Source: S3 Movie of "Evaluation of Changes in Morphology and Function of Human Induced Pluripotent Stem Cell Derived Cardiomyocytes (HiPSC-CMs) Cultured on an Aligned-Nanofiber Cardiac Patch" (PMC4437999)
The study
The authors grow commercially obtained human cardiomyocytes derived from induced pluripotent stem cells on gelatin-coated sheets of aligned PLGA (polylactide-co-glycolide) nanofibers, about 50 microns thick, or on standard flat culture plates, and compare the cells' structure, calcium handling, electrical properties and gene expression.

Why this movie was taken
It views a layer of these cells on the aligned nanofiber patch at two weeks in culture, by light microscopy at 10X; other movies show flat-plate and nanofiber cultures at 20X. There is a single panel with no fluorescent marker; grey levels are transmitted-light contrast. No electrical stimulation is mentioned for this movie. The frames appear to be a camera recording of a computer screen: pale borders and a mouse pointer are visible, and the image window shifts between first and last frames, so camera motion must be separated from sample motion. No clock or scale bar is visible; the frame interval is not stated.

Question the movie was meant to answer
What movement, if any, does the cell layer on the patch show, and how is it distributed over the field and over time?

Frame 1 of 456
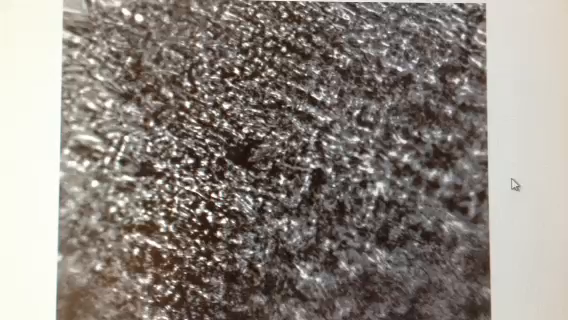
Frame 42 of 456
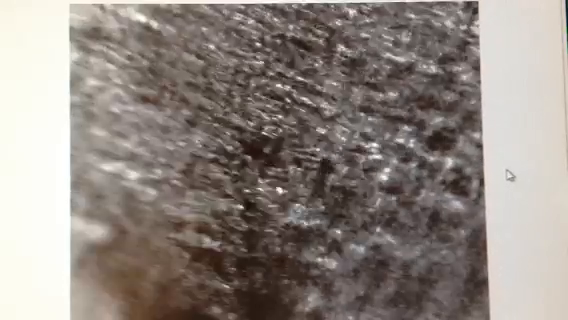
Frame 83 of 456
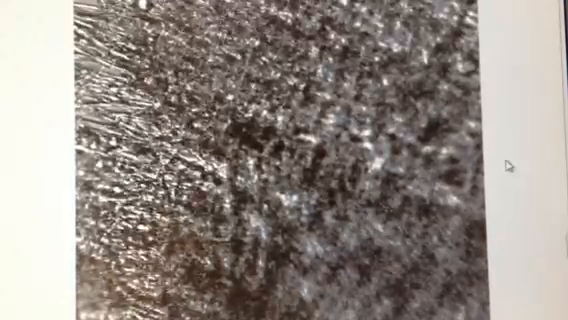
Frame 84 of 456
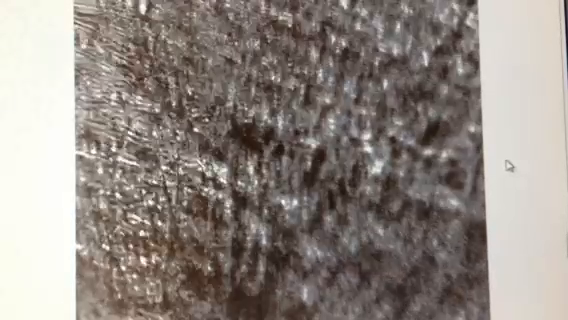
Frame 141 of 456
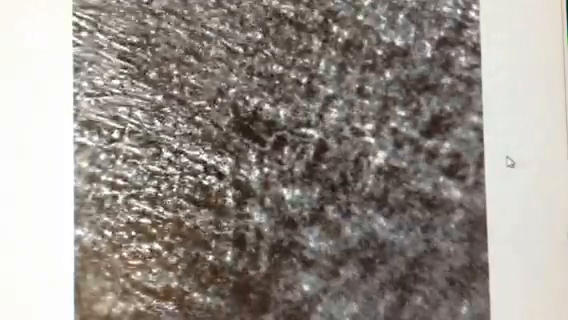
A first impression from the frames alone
The two movements repeat in a three-to-two pattern, so they may be loosely phase-locked rather than unrelated. Seen: noted rightward onsets are near frames 34, 107, 173, 231, 312, 373 and 432. Single intervals vary (73, 66, 58, 81, 61, 59), but every third onset is separated by 197, 205, 200 and 201 frames. Downward shifts start near 84, 289 and 384, with one inferred inside the third excursion, so they are roughly 100 frames apart. One already fading at frame 1 fits the same spacing. The state just before each beat also repeats in order. Beats 1, 4 and 7 start while a downward shift is still releasing (compare 27, 222, 430). Beats 2 and 5 start from a fresh downward shift (105, 310). Beats 3 and 6 start from the flat rest state with crisp left-side streaks (170, 372). This revises the earlier statement that the movements are not locked in phase. Established: weakly coupled oscillators can lock at integer ratios. Inference: two pacemaking regions joined by weak electrical or mechanical coupling, or a beating region plus a slow rocking mode that it drives. Only about two full super-cycles are recorded, so coincidence is quite possible.

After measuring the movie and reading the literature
Beating heart-cell patch shows two separate movements
A sheet of human heart cells on nanofibers jerks sideways seven times and, separately, steps downward four times in one recording, roughly three sideways beats for every two downward steps, but that is too few events to tell whether the two rhythms are linked.

The claim of locking needs a recording long enough to see whether the phases drift. This one holds about two super-cycles, so that test cannot be run, and the tests that can be run disagree.

What is solid is that the patch makes two movements. After camera drift was removed with the pointer and window edges, tracking shows seven rightward excursions of 13-16 px, with the left side leaving focus. There are also four abrupt downward steps. Two of the four, at frames 84 and 292, fall between beats with almost no sideways motion, and are larger at left than right. The other two fall inside beats 3 and 6, where the fastest downward change is 5.3-5.5 px per four frames, against 0-2.1 in the other five beats. The first reader's inferred step inside the third excursion is therefore there. The pointer does not step at 84, 292 or 384.

The proposed order is only partly there. Before the seven beats the downward position is -1.1, 9.0, 3.0, -0.8, 8.8, -5.4 and -2.0 px: beats 1/4/7 and 2/5 repeat, beats 3/6 do not. A slow descent over frames 148-170 precedes beat 3. If the third event is dated at its abrupt step (179), downward steps recur after three beats within 0.05-0.15 cycle, which independent rhythms match in 2-13% of simulations. If it is dated at the slow descent, the mismatch is 0.34-0.46 and chance matches it in more than half. The even three-beat spacing gives permutation P of 0.07-0.16 with tracked or redrawn onsets, and 0.044 only with the reader's own. All these tests were chosen after seeing the data.

The longest beat interval contains a late downward step, but the second longest is tied, so delay of one rhythm by the other is no more than a hint.

Two contractile sources with a period ratio near 1.5 is the likeliest reading. That the downward movement is active contraction, where it arises, and how it is coupled were not tested. One source rocking a loose sheet remains possible. Replay is not supported and playback stutter is unlikely.

S1 and S2 show one rhythm each, but are different fields, so this is weak evidence.

The paper calls S3 synchronized beating of the entire patch; none of the five figures opened plots patch motion. Separate contractile centres with different frequencies are already known in iPSC-cardiomyocyte cultures (PMC5583397). Minutes of calcium or voltage mapping over the whole patch would decide.

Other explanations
1) True 3:2 locking through weak coupling, about 15%. For: 84/292 and 179/384-390 each recur after three beats (208 and 205-211 frames); null P 0.017-0.125 with that dating. Against: two super-cycles; slow descent at 148-170; beats 3/6 start 8.4 px apart; null P 0.53-0.85 with the earlier dating; interval regularity not below 0.05 with any tracked onset.
2) One source with variable conduction, or a slow rocking mode of a loose sheet, about 20%. For: the left side leaves focus in every beat, as a lifting sheet would; the 148-170 descent is nearly rigid; 2 of 4 steps fall inside beats. Against: abrupt steps at 84 and 292 between beats.
3) Camera, screen or stage movement as cause of the steps, about 5%. Against: the pointer does not step at 84, 292 or 384; steps have a spatial gradient. A stage or focus change in the original recording is not excluded for the 148-170 descent.
4) Looped playback: not supported.
5) Multiphasic contraction within each beat on rigid substrates (PMC9299844): does not account for steps between beats.

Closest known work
Nearest: PMC5583397 (opened). Optical flow in unlabelled iPSC-cardiomyocyte cultures shows separate contractile centres beating at distinct frequencies in one field, synchronising days later, and warns that cells can be moved passively. Same: more than one rhythm in one sheet. Left as new: the case on a nanofiber patch whose movie is described as synchronized, and the unproven near-3:2 timing.
PMC12900431 (opened): hiPSC-CM spheroids under periodic light stimuli show N:M entrainment; parasystole modelled from patients. Differs: driven, not two spontaneous regions.
PMC8313529 (opened): two spheroids at 0.86 and 1.54 Hz beat independently until compressed, then synchronously. Differs: spheroids, no 3:2 in the passages read.
PMC4452796 (opened): changing activation sites in rat monolayers on PDMS.
PMC9299844 (opened): multiphasic contraction on rigid substrates.
PMC5797104 (not opened, abstract): theory of entrainment by a mechanical probe.

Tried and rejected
Loop test by full similarity matrix: no replay found. PCA traces mix the two movements; not used for timing. Left and centre block tracks jump when the left defocuses; not used. Two-frame shift maps during beats have low correlation; used only for the between-beat steps and the 148-170 descent. Playback stutter: update density steady. An earlier draft used P values from one set of onsets and a 1-in-15 argument about the two longest intervals; with tracked onsets the second longest is tied, so that argument is withdrawn and P values are given as ranges. No clock, so no rates in Hz.

